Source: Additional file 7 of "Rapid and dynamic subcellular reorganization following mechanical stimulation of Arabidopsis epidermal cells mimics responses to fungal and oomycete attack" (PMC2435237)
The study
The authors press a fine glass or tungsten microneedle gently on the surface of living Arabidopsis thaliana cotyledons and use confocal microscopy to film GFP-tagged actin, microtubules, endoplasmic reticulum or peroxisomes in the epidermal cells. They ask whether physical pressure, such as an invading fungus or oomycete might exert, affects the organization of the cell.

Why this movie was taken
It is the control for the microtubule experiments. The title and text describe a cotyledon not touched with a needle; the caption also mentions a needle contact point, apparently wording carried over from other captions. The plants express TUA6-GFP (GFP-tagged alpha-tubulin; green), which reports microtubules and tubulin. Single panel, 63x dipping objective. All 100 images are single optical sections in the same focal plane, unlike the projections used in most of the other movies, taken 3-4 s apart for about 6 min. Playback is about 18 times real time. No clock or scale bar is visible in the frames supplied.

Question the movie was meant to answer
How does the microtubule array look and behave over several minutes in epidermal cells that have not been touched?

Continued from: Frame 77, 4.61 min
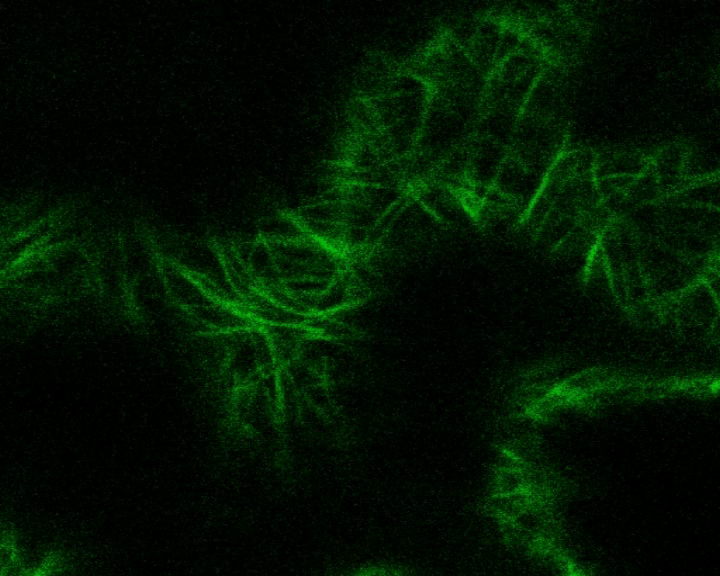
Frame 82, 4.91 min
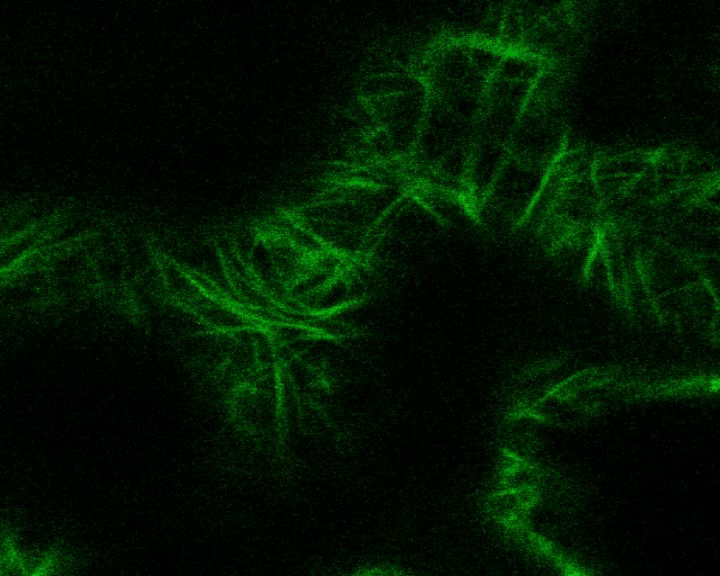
The cytoplasm gathers into a band across the top of the upper lobe while the cortical array stays anchored. The lobe's haze thins, and within about 8 seconds, by 4.85 min, the TUA6-GFP band spans the upper ends of several long filaments, sharpening by the end. These filaments keep their tracks and stand out against a darker interior, so this is probably tubulin-rich cytoplasm redistributed along the lobe's edge rather than new cross-linking microtubules.

In the lower cell, the pool that reached the bend drains by 4.73 min, leaving a fine oblique arc that persists, probably a microtubule it had hidden. Below the bend, clearing haze makes the fixed transverse bars and the signal between them look like one zigzag strand; the bars themselves have not moved.

Near the stout filament, the strand reaching the inner margin disappears, exposing short filaments. Haze swells around the long straight filament, then spreads. The outer part of that filament is left much weaker than before 4.4 min, and the signal now at its inner end arrives together with the haze, so it does not show that the lost end has regrown. Passing cytoplasm can mimic both bundling and recovery. Beyond it, the two parallel filaments that extended from the descending filament's foot persist.

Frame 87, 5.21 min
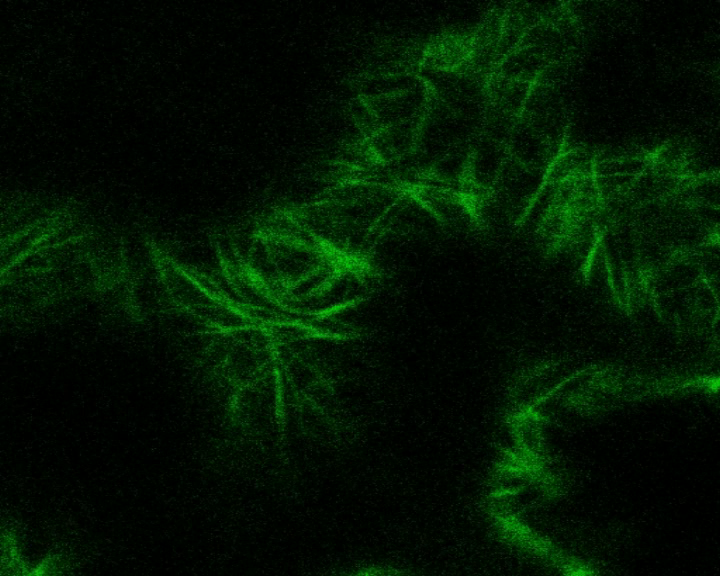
The cytoplasm dissolves its band across the upper lobe, which confirms that it was transient. TUA6-GFP signal spreads from the band into the lobe within about 8 seconds, then gathers in a soft patch at one side of its tip. As the band disperses, the lower part of a long oblique filament fades within about 4 seconds and stays faint, while its upper part keeps its track. Rapid depolymerization is possible, but loss of overlying cytoplasm or a focus change would also explain it.

Tubulin-rich haze also builds between the outer oblique filament and the short, stout one, peaking near 5.15 min without shifting either. Above the curved bundle, signal condenses at the inner margin into another bright focus; the neighbouring filaments have not turned toward it. In the lower cell, streaming probably refills the gap below the bend, while the fine oblique arc persists, supporting its reading as a microtubule. After five minutes untouched, the array keeps its mixed orientations.

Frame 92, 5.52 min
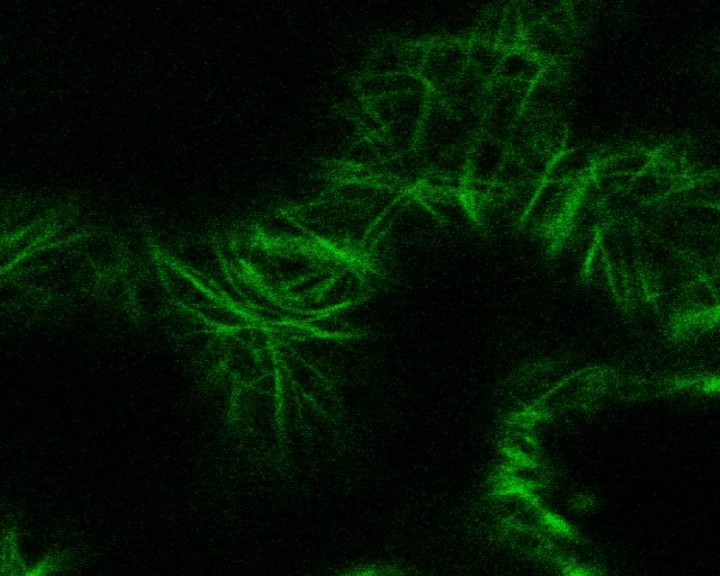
The cytoplasm redraws its strands again while most of the cortical array stays anchored. In the lower cell, diffuse TUA6-GFP signal below the bend condenses within about 4 seconds, by 5.39 min, into an oblique strand that then extends farther down the margin. As the haze thins, the short transverse bars stand out above it at the same sites they have held throughout, as cortical microtubules would. The fine arc at the bend also holds its track, strengthening its reading as a microtubule.

An isolated patch also appears inside this cell at 5.27 min, then brightens, fades and brightens again near the same place. It is probably a cytoplasmic strand through the vacuole cut by the optical section, rather than a free cluster of tubulin.

Haze beside the outer oblique filament narrows into a broad strand, and another pool gathers beyond the stout filament; neither filament moves. The focus above the curved bundle spreads into a band, confirming it was transient, while the curved filaments keep their arrangement.

In the lobe below them, the oblique filament that had crossed since the first minute loses its middle by about 5.4 min, probably by depolymerization, leaving mainly filaments that spread downward from beneath the curved bundle.

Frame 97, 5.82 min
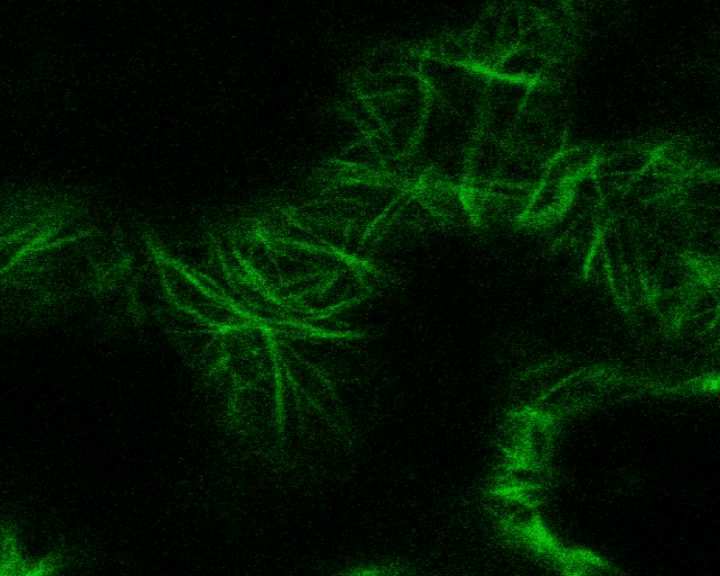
The cytoplasm pulls its soft pools into sharp strands while the cortical array stays anchored. In the upper lobe, TUA6-GFP signal along the tip brightens by 5.64 min, shifts inward, then narrows by 5.82 min into a thin, tilted strand crossing several long filaments that keep their tracks. Had only the last frame been available, it could pass for a new microtubule bundle; its history suggests a streaming strand.

Beside the outer oblique filament, the broad parallel strand spreads at its lower end toward that filament's foot by 5.64 min, then slims and bends into an S-shape. The straight filament beside it does not deform, so this too is probably cytoplasm. The pool beyond the stout filament moves up and disperses, while that filament stays put.

Signal above the curved bundle thickens until 5.76 min, then thins within about 4 seconds, leaving fine filaments distinct. In the lower cell, the isolated patch persists to 5.70 min and then disappears, as expected of a strand leaving the section. Nearly six minutes untouched, the array retains its mixed orientations.

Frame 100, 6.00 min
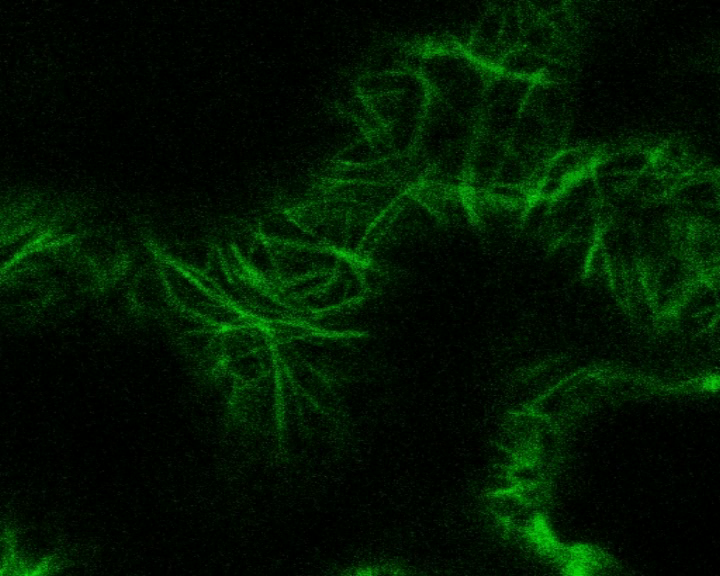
The cytoplasm ends the movie still reshaping its strands while the cortical array stays anchored. Beside the outer oblique filament, the S-shaped strand straightens within about 4-7 seconds; its lower part draws away from that filament's foot, and by 6.00 min it slants down to meet the filament partway along. The filament keeps its track, so the strand is probably streaming, tubulin-rich cytoplasm rather than a bending microtubule bundle. At the tip of the upper lobe, the strand lengthens and curves along the lobe's edge, again without shifting the long filaments it crosses. The patch beyond the stout filament spreads into haze.

In the lower cell, haze thins along the margin, sharpening the short bars and the fine arc at the bend, as signal condenses farther down the band.

Over six minutes untouched, then, the array keeps its mixed orientations overall, but not the same filaments. The stout filament and the lower cell's bars have lasted throughout, whereas the lobe below the curved bundle has exchanged much of its array and now holds filaments fanning out from a bright central bundle. Cytoplasmic foci form repeatedly but are brief and draw no microtubules toward them. A response to touch would therefore need to be localized and lasting, because gain, loss and bundling of filaments are normal here.

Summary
Pavement cells keep their cortical microtubules against the plasma membrane while cytoplasm moves in a thin layer beneath. TUA6-GFP showed both, at different speeds. Tubulin-rich pockets and strands changed within seconds, probably by streaming: a strand beside the short, stout filament broke up near 1.0 min, re-formed and vanished by 2.97 min without moving it; pools met repeatedly at the foot of the upper lobe's descending filament (2.0-3.4 min); and a pocket travelled along the lower cell margin (4.4-4.6 min) roughly ten times faster than a filament tip that grew steadily along the outer margin (about 1.5-3.0 min).

The array remodelled filament by filament. A fine filament crossed the long straight one by 2.2 min, a curved filament in the lobe below the curved bundle lost half its length between 2.1 and 2.7 min, and two parallel filaments extended from the descending filament's foot toward the long straight one (about 3.9-4.5 min). The long straight filament lost its inner end near 4.2 min and weakened along its outer half soon after. In the lobe, two strands drew into one bright bundle.

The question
Untouched cells keep a spread-out array of mixed orientations for six minutes, but they do not keep the same filaments. Compared with the start, the filament pattern is almost unchanged after 18 seconds (correlation about 0.9), but by 6.00 min the correlation has fallen to about 0.3 in the lobe below the curved bundle and 0.4-0.5 in the upper lobe and left arm. At the stout filament it stays near 0.9, and the lower cell's transverse bars also hold their sites. Neither cell reorganizes as a whole. Bright cytoplasmic foci were brief and drew no filaments toward them. Filaments do meet beneath the curved bundle, more conspicuously by the end, so convergence alone need not indicate touch.

The movie answers the question clearly for overall layout and shows that turnover is considerable. Individual cases stay uncertain, because a single optical section cannot always separate growth or shortening from focus changes and passing haze. It contains no touched cell. In a companion film of a needle-touched cell, by contrast, signal at the contact point rises and stays raised to the end, a lasting local gain not seen here.

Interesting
1. Cytoplasmic pools recur at the same place, the foot of the descending filament (about 2.1, 2.5 and 3.4 min). Actin tracks may meet there. I am fairly confident of the recurrence, less so of its cause. Film TUA6-GFP with a red actin marker and a soluble red protein, then apply latrunculin.

2. Two filaments arrive at the long straight filament just as it loses its inner end and the filament crossing it loses an arm. This could be shrinkage on encounter, severing at the crossing by katanin, or coincidence. I am confident of the gains and losses, not of a causal link. EB1 comets and a katanin mutant would help separate these.

3. Filaments meet beneath the curved bundle and fan into the lobe below, where two strands merge into one. This could be a nucleation site, or crossing and bundling where the cell narrows. A gamma-tubulin complex marker would show where filaments start. The stout filament's persistence suggests a stabilized bundle, a guess that photobleaching could test.

